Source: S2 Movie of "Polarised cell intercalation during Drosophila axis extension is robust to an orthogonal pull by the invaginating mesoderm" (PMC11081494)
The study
The authors film living Drosophila embryos during gastrulation, track thousands of cells, and compare wild type with twist mutants, which are defective in mesoderm invagination, to ask whether that movement affects extension of the neighbouring ectoderm (the germband).

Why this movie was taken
It is an example of cell tracking in one twist embryo (twi201118_1), mounted ventrally/ventrolaterally; S1 Movie is the wild-type counterpart. Grey is Gap43Cherry, a cell membrane marker, at the level of the apical adherens junctions, extracted from spinning-disc confocal stacks as a layer following the embryo's curved surface. Magenta lines are tracked cell contours; white dots are cell centroids. Tracking was manually corrected; inaccurately tracked cells and incomplete cells at the embryo edge were removed, so areas without magenta can still contain cells. Presumptive mesoderm and mesectoderm have not yet been excluded. Single panel; one frame every 30 s; printed clock from -15 to +30 min, 0 being the start of GBE. About 20.5 °C. No scale given.

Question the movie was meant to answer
How do individual cells move and change shape and arrangement over this period in a twist embryo, for comparison with wild type?

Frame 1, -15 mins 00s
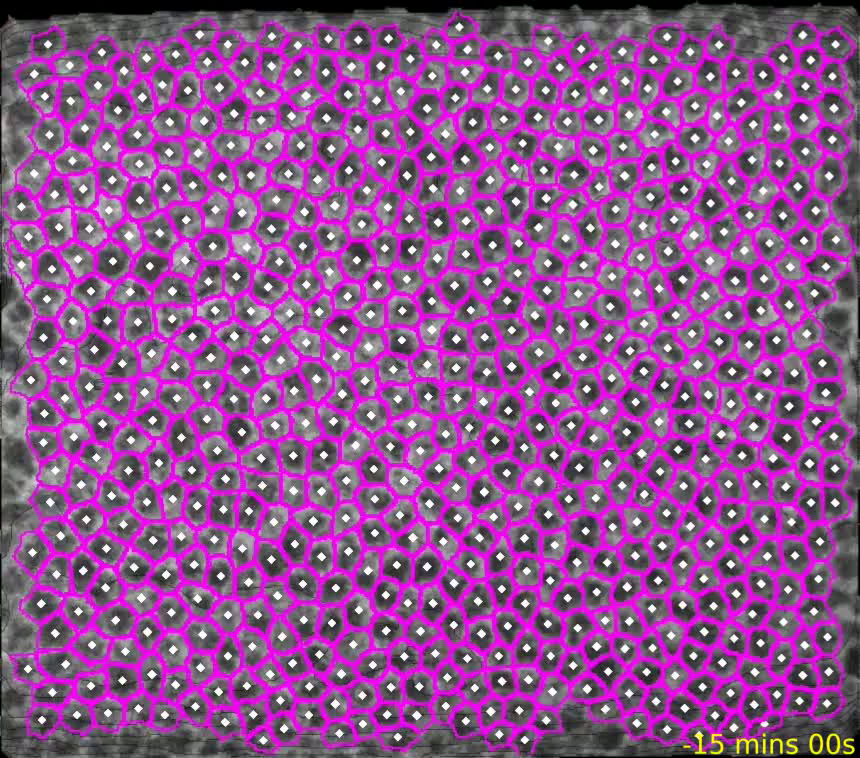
The embryo's ventral and ventrolateral surface is a single epithelial sheet, newly formed by cellularisation and held together by apical adherens junctions. In wild type, Twist and Snail switch on the mesoderm programme along the ventral midline. Twist targets such as Fog and T48 drive Rho and myosin II activity at the cell apices, so the cells constrict and fold inward, and the neighbouring ectoderm is stretched toward the midline. The ectoderm then extends along the head-to-tail axis. Planar-polarised myosin II shrinks junctions between anterior and posterior neighbours, driving intercalation, while the invaginating posterior midgut pulls from behind. Without Twist, apical constriction is not sustained and invagination is defective, so the experiment asks how the ectoderm behaves when most of that ventral pull is missing.

Fifteen minutes before extension, the sheet is intact and still looks uncommitted mechanically. The Gap43Cherry outlines show compact, roughly isotropic polygons of similar size, with no furrow, no band of constricted apices and no consistent stretching toward a midline. Presumptive mesoderm therefore cannot be told from ectoderm by shape. Some apices carry more membrane signal than their neighbours, perhaps because their surfaces lie at a slightly different height, so I would not read this as cell fate. A single frame cannot show movement or neighbour exchange.

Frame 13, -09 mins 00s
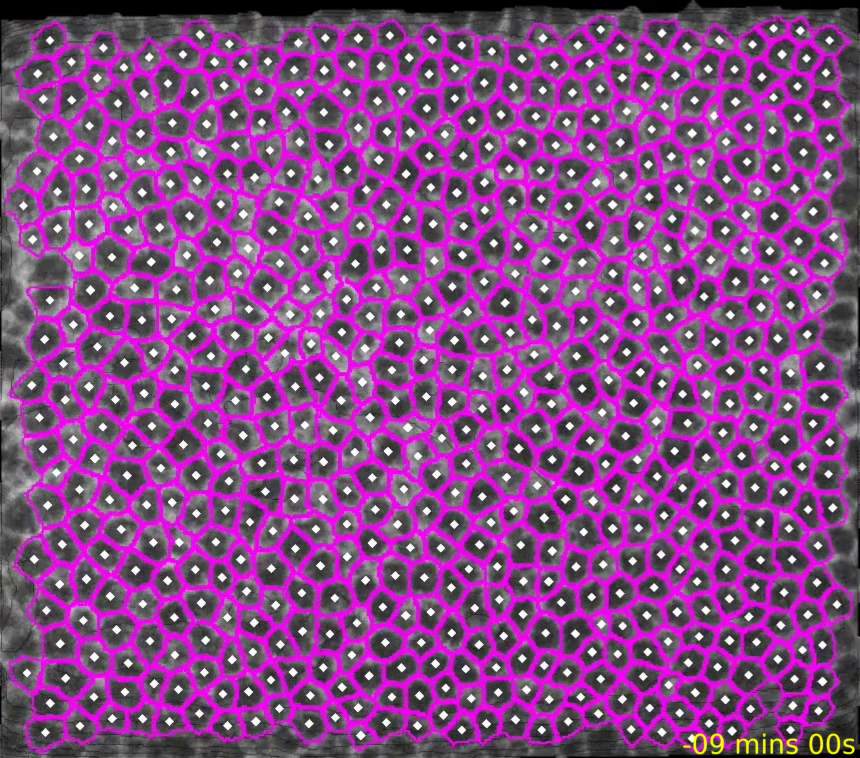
The sheet is still in its pre-extension state: over these six minutes the epithelium stays continuous, the cells remain compact polygons, and the distance between the two flanks does not change. There is no tissue-scale flow toward a midline, no furrow and no sustained elongation along one axis.

Apical sizes become somewhat more uneven across the whole sheet, with small apices beside larger ones. The smallest apices are no commoner in the central part than on the flanks; what is concentrated centrally is membrane-rich haze inside the outlines. In other studies, Twist-depleted ventral cells still pulse, but mostly without holding each contraction (PMC4445457). With no central excess of small apices, ordinary contractile fluctuations shared by all cells explain the unevenness at least as well, and nothing here identifies fate.

The Gap43Cherry haze inside many outlines fades gradually. Apical membrane is probably smoothing as cellularisation ends, or the extracted layer now cuts slightly below the apical caps, which would fit the earlier height explanation.

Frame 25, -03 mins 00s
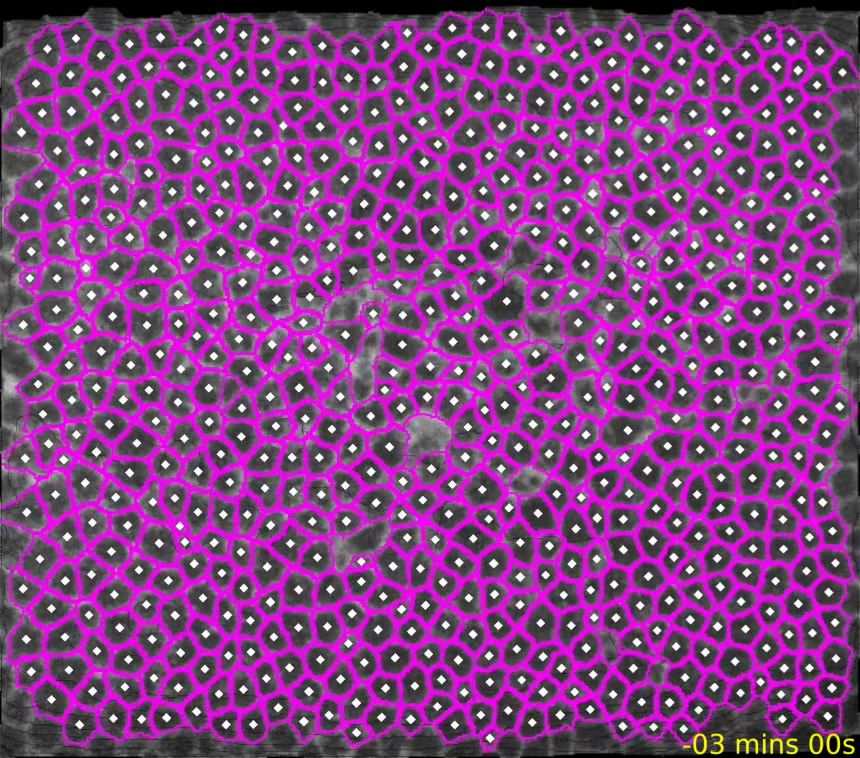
The sheet is becoming mechanically uneven and its two sides start to draw together, but it is not folding. From about −6.5 min some apices become very small while neighbours stay broad. This happens on the flanks as well as in the middle: very small apices are equally common in both, about one in eleven. Only the broad apices, and the patches where outlines are lost, are commoner along the central band. There is no continuous row of constricted cells and no furrow.

From about −6 min both flanks move inward, each by roughly a quarter to a third of a cell diameter, so the ventral zone between them narrows by about 5%. The flank cells stay compact and the flanks themselves do not narrow, so the shortening lies in the ventral zone. A weak, poorly held contraction of presumptive mesoderm would do this. Twist-depleted cells are known to keep pulsing without ratcheting (PMC4445457), though nothing in this marker identifies fate.

Untracked gaps with diffuse Gap43Cherry signal come and go in the middle, probably where apices bulge or dip through the extracted layer; they are not evidence of lost cells. Elsewhere the membrane haze has largely cleared, and the sheet shows no head-to-tail extension yet.

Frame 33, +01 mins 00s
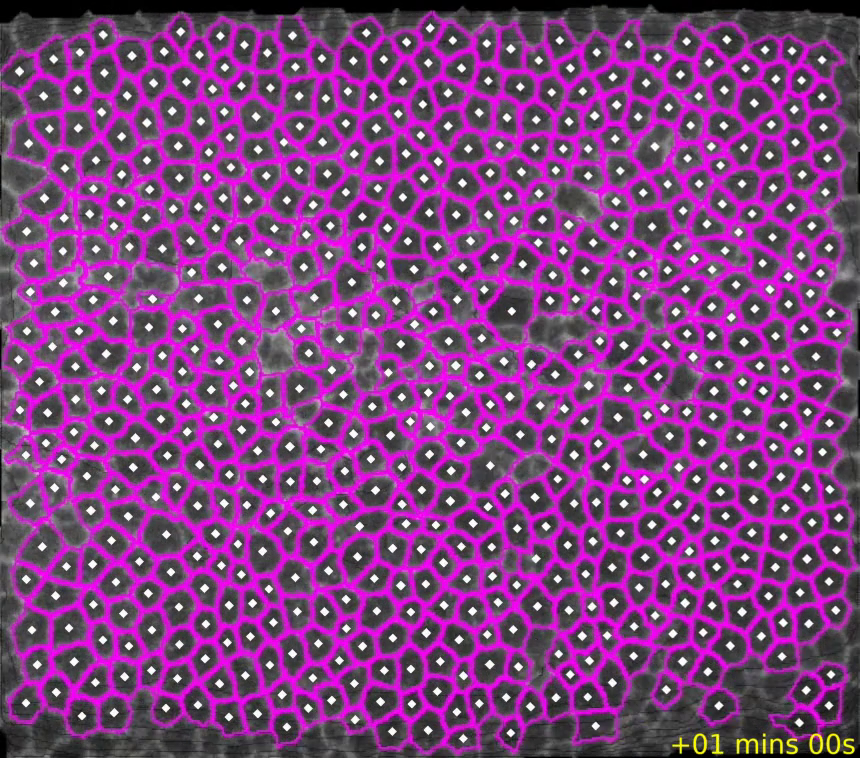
The sheet crosses the nominal start of germband extension without internalising its ventral cells. The central band now stands out: tiny apices become commoner there than on the flanks (about one in six against one in nine), mixed with broad, apparently relaxed or stretched ones, and one very broad apex persists beside crowded small neighbours. Contraction there probably continues without coordinated, sustained shortening, as expected without Twist, so no furrow forms.

The inward drift of the flanks quickens. Cells on both sides shift toward the band by about half a cell diameter in four minutes, and the ventral zone narrows by a further 8%. The flanks do not narrow, their cells stay compact, and nothing lengthens along the head-to-tail axis. That favours a weak residual ventral pull over early convergence of the ectoderm, although sinking of some ventral apices could also draw the sides together. The pull is slight: in the wild-type counterpart movie, cells beside the furrow are already two to three times longer than wide at this time.

The large diffuse Gap43Cherry patch in the band shrinks and gives way to small outlined apices, while other gaps open and refill nearby. This supports local changes in apical height or shape rather than cell loss.

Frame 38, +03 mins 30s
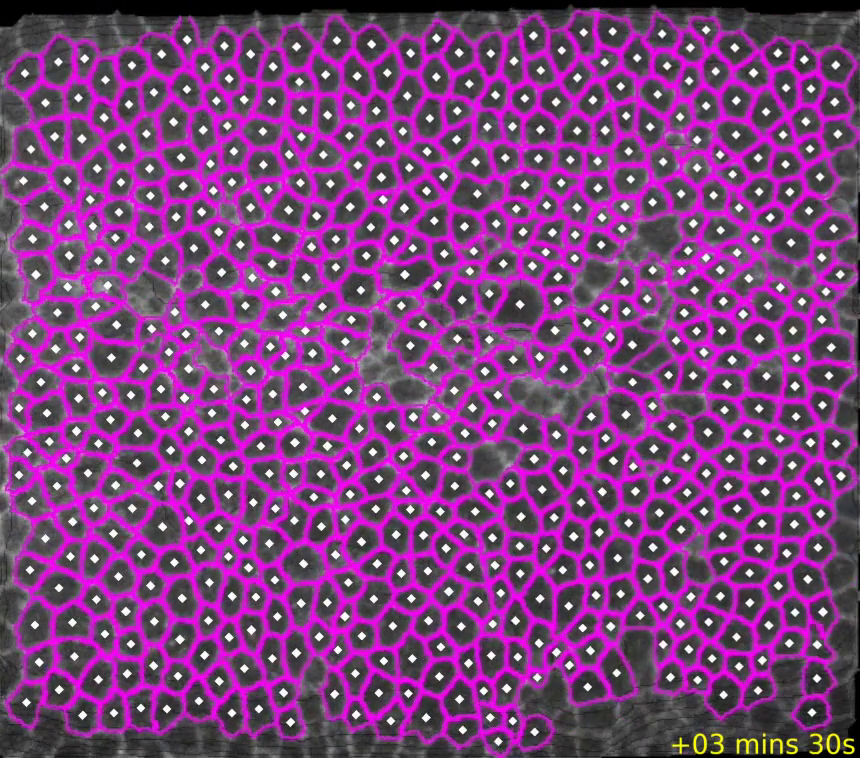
The flanks keep closing on the central band while the band itself stays at the surface. Cells on both sides move inward by roughly a quarter to 0.4 of a cell diameter in two and a half minutes, yet the flanks themselves do not narrow and their cells even enlarge slightly. The ventral zone is what shortens, as about a fifth of its tracked apices are now very small, so a weak residual ventral pull fits better than convergent extension of the ectoderm.

Head-to-tail extension has just become detectable. Cells near one end of the sheet advance by about a third of a cell diameter while those at the other end barely move, a lengthening of only about 0.5% per minute.

Within the band, apical organisation deteriorates locally. Just beside its centre, outlined apices give way from about +2.5 min to a larger patch of diffuse Gap43Cherry, while smaller gaps shift elsewhere. The very broad apex persists almost in place. Probably some ventral cells dip or tilt out of the junctional layer individually as contraction displaces them, rather than folding together. Whether the larger patch begins a delayed, partial fold depends on whether it lasts and joins its neighbours.

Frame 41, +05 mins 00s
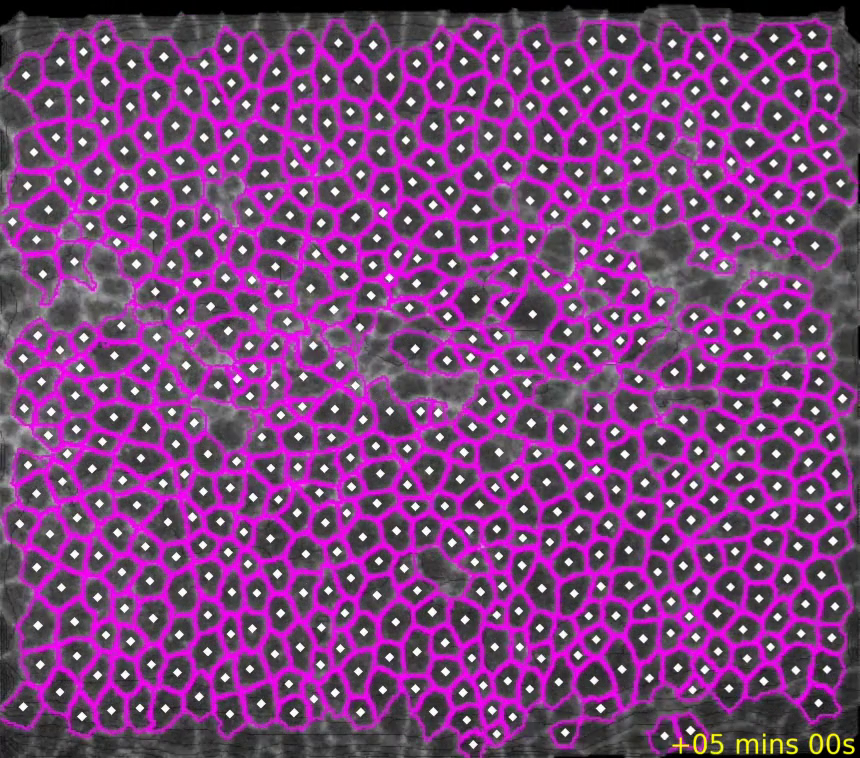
The ventral band is losing a flat apical surface in separate places rather than folding as one tissue. Near both ends of the imaged band, outlined small apices give way to diffuse Gap43Cherry. One end opens by +4 min, partly regains outlines at +4.5 min and opens again. The opposite end breaks up more gradually. Local contraction and crowding are probably tilting or dipping apices below the junctional layer, without the sustained, shared constriction that would link them. The patch beside the centre narrows while others persist, so it does not yet support a single delayed furrow; the broad apex also remains at the surface.

Head-to-tail lengthening doubles to about 1% per minute: cells near one end advance by about 0.4 of a cell diameter in ninety seconds while those at the other barely move. The flank cells themselves lengthen and enlarge, and the flanks do not narrow, so this early extension looks like stretching rather than intercalation. Both flanks still move inward by up to a quarter of a cell diameter, least at the slow end. One cell beside the band narrows across it and lengthens along it, perhaps pulled along the head-to-tail axis. Most flank cells stay compact, so strong ventral stretching is absent.

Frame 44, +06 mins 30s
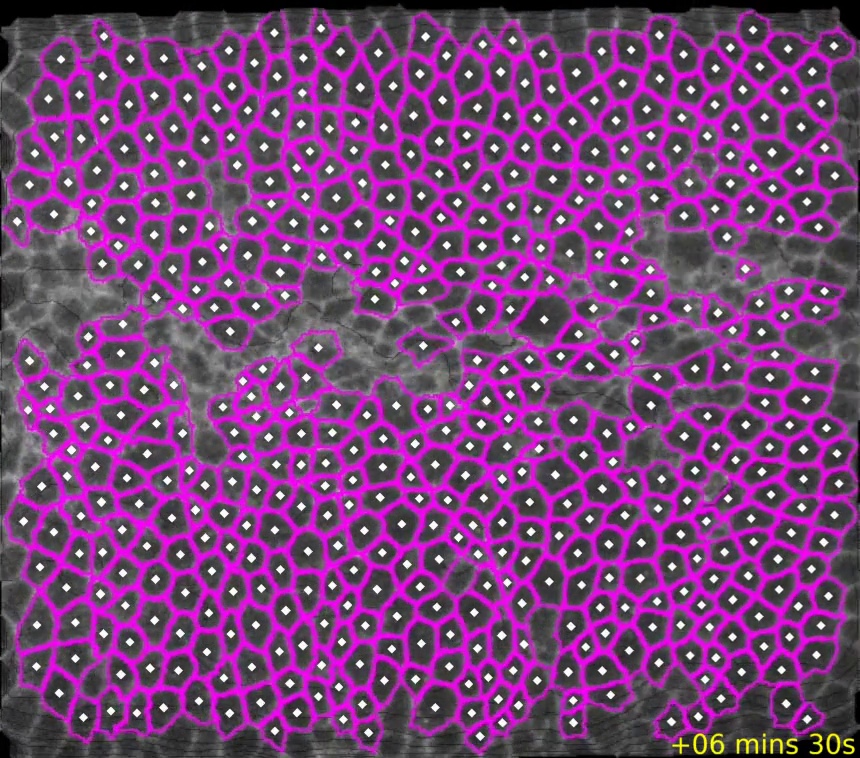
The germband now lengthens at about 2% per minute. Cells near one end of the imaged sheet barely move along the head-to-tail axis, the broad ventral apex shifts about a third of a cell diameter, and cells near the opposite end shift by about two-thirds the same way. This graded displacement means the sheet is stretching, not just sliding. The flank apices enlarge while the flanks scarcely narrow, so most of this lengthening is cell stretching, as a posterior midgut pull would produce. Only a few neighbour exchanges occur, too few to carry it. Inward drift persists, at about a quarter to a third of a cell, in the middle and fast part of both flanks and is almost absent at the slow end.

In the slower-moving half, the ventral band loses its clear apical pavement. By +6 min the separate diffuse patches join into an irregular strip that persists at +6.5 min, revising the view of purely isolated defects. Small, blurred Gap43Cherry outlines remain inside it, so crowded cells are probably tilting or sinking slightly, perhaps starting a shallow, late fold. The other half, including the broad apex, stays largely at the surface.

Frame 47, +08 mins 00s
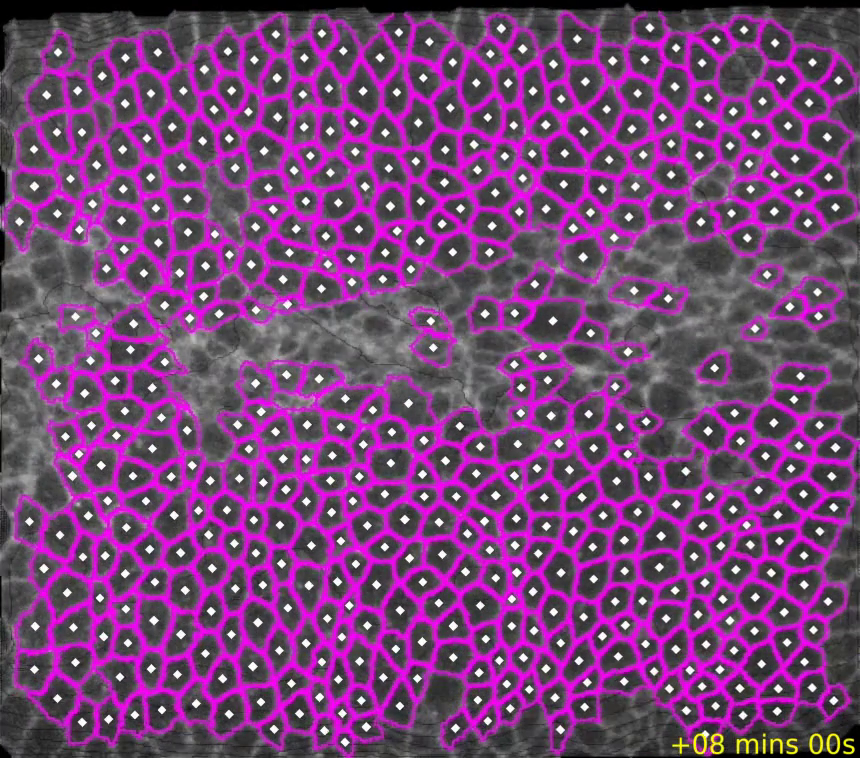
The ventral band now loses its flat, clearly outlined surface along nearly its whole imaged length. At +7 min much of the faster-moving half is still outlined, but by +8 min only islands remain, including the broad apex. The strip in the slower half widens into a hazy field of tiny Gap43Cherry outlines, whereas broader, blurred polygons remain in the other half. These cells are probably crowding, tilting or sinking unevenly, with no closed furrow; some lost contours may simply be untrackable. This corrects the view that one half would stay largely flat.

The ectoderm extends faster, at about 2.5% per minute. Cells near the slow end barely move along the head-to-tail axis, while those at the other end advance by about three-quarters of a cell diameter. The flanks narrow only slightly, so cell stretching still carries most of the lengthening, which fits a posterior midgut pull. Intercalation is beginning in a few places: cells that were head-to-tail neighbours lose contact and a new junction forms between those above and below. Inward drift is down to about a fifth of a cell, and flank cells stay fairly compact, so the disordered band is not exerting a strong pull.

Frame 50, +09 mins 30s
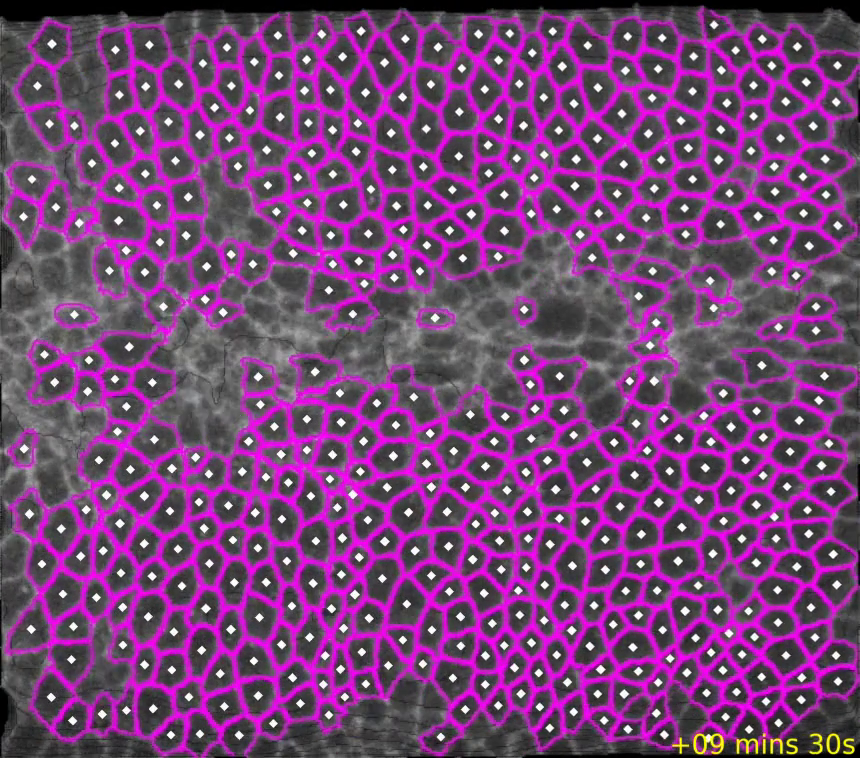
The ectoderm lengthens faster still, near 3% per minute, while the ventral band stays at the surface, so extension is proceeding beside a mesoderm that has not internalised. Along the head-to-tail axis, cells at the slow end edge backward slightly, the broad ventral apex shifts about a quarter of a cell diameter, and cells near the other end advance about three-quarters. Flank cells at the fast end are now somewhat long along the head-to-tail axis, while those at the slow end are not. Such a gradient is known to come from posterior endoderm invagination and persists without mesoderm invagination (PMC4636290), so posterior pull probably contributes here. One flank also starts to narrow: its outer rows move inward by about a third of a cell, its inner rows by a fifth.

Within the band, small apices in the faster half regain outlines and by +9.5 min nearly bridge the two flanks. The broad apex loses its tracked contour but remains visible. These cells are probably tilting and changing height reversibly, which weakens the idea of a late fold in that half. The slower half stays a haze of blurred Gap43Cherry outlines. New tracking gaps at its flank edges still contain cells, so they do not show ingression.

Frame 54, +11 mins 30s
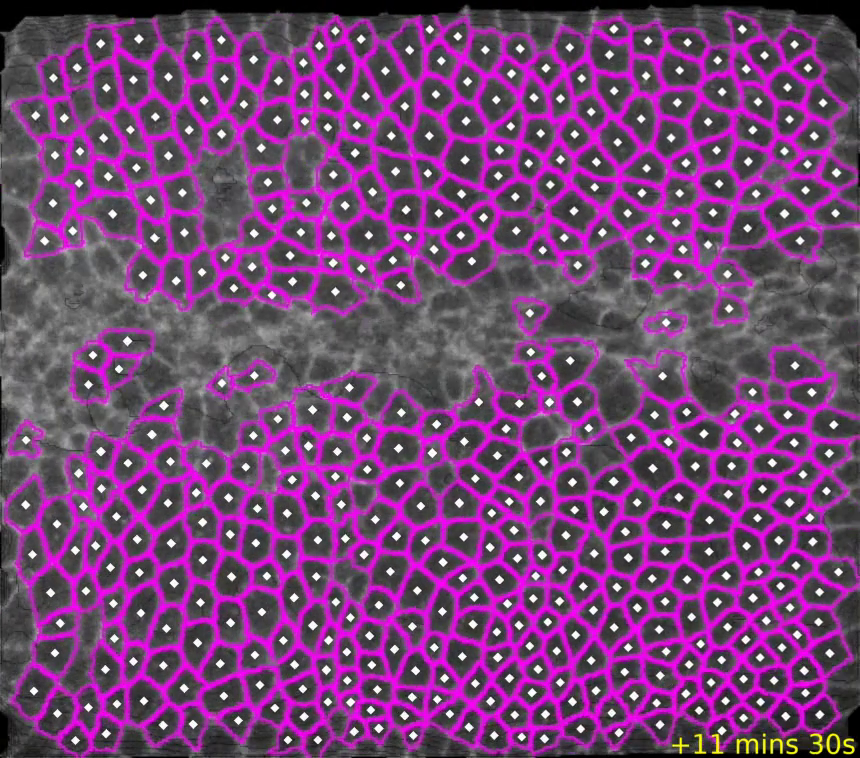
Ectoderm extension is at its fastest so far, about 3.5% per minute, and it now comes with real convergence. Flank cells at the fast end advance about one cell diameter along the head-to-tail axis, mid-sheet cells about a quarter to a third, and slow-end cells retreat by about a third. In one flank, outer rows move inward by about half a cell while rows beside the band move far less, so that flank narrows at over 2% per minute; the other narrows a little less. Neighbour exchanges now run nearly all one way, separating head-to-tail neighbours, so oriented intercalation is adding to the stretching of fast-end cells. The distance between the flanks holds steady, so the ventral band is not being squeezed; it is carried and probably stretched lengthwise.

The broad ventral apex moves with the faster half and seems to lengthen along the head-to-tail axis, as passive stretching would predict. Its outline fades and breaks up from about +11 min, so partial sinking could give the same shape.

The bridge of outlined apices beside it breaks up by +10.5 min, so its recovery was temporary. Small Gap43Cherry outlines remain across the hazy band, with no closed furrow. Next to it, several broad apices persist along one margin, perhaps stretched by local contraction.

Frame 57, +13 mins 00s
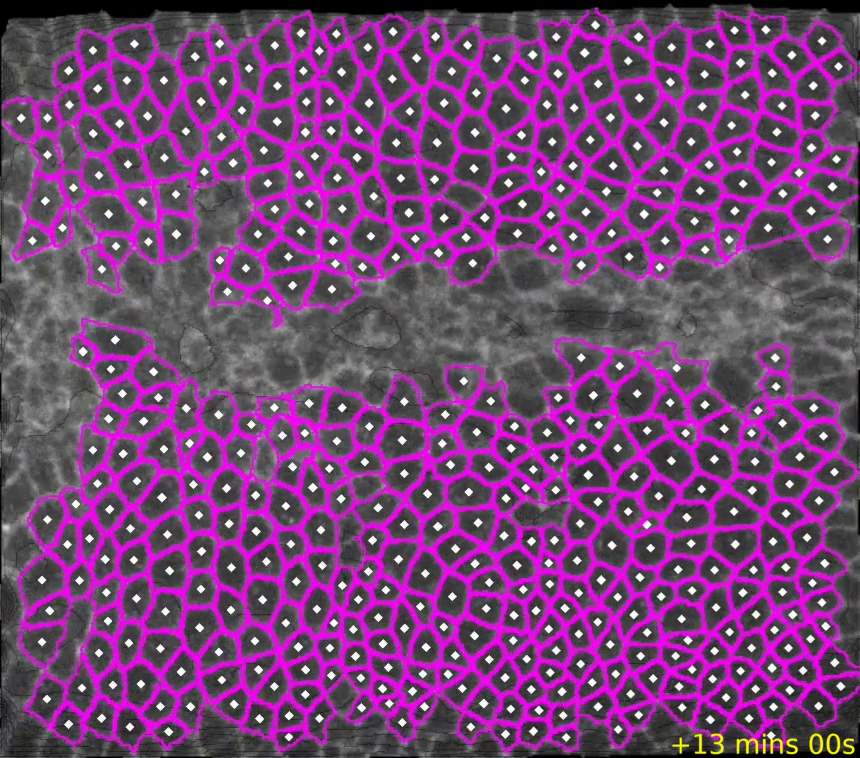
The germband is stretching at both ends, still at about 3.5% per minute. One end advances about 0.85 of a cell diameter along the head-to-tail axis in ninety seconds, and the other retreats by about a fifth. Convergence strengthens: in one flank the outer rows move inward by about 0.6 of a cell and the inner rows by a quarter, and the other flank narrows more slowly. Cell shape change accounts for about half of the recent lengthening, most clearly at the fast end, where apices are long along the axis. Rearrangement supplies the rest, and completed exchanges can be followed in which head-to-tail neighbours part and a new junction forms across them.

Within that flank, one apex shrinks to about a third of its area between +11.5 and +13 min as its neighbours close around it. It still has a traced outline, so a contractile pulse or a contour error fits better than loss from the layer.

The ventral band remains a haze of small Gap43Cherry outlines with no closed furrow, and its last tracked islands in the faster half are gone. The broad apex is now at most a faint, thin spindle, consistent with passive stretching or with sinking. Broad marginal apices regain contours, so they had stayed at the surface.

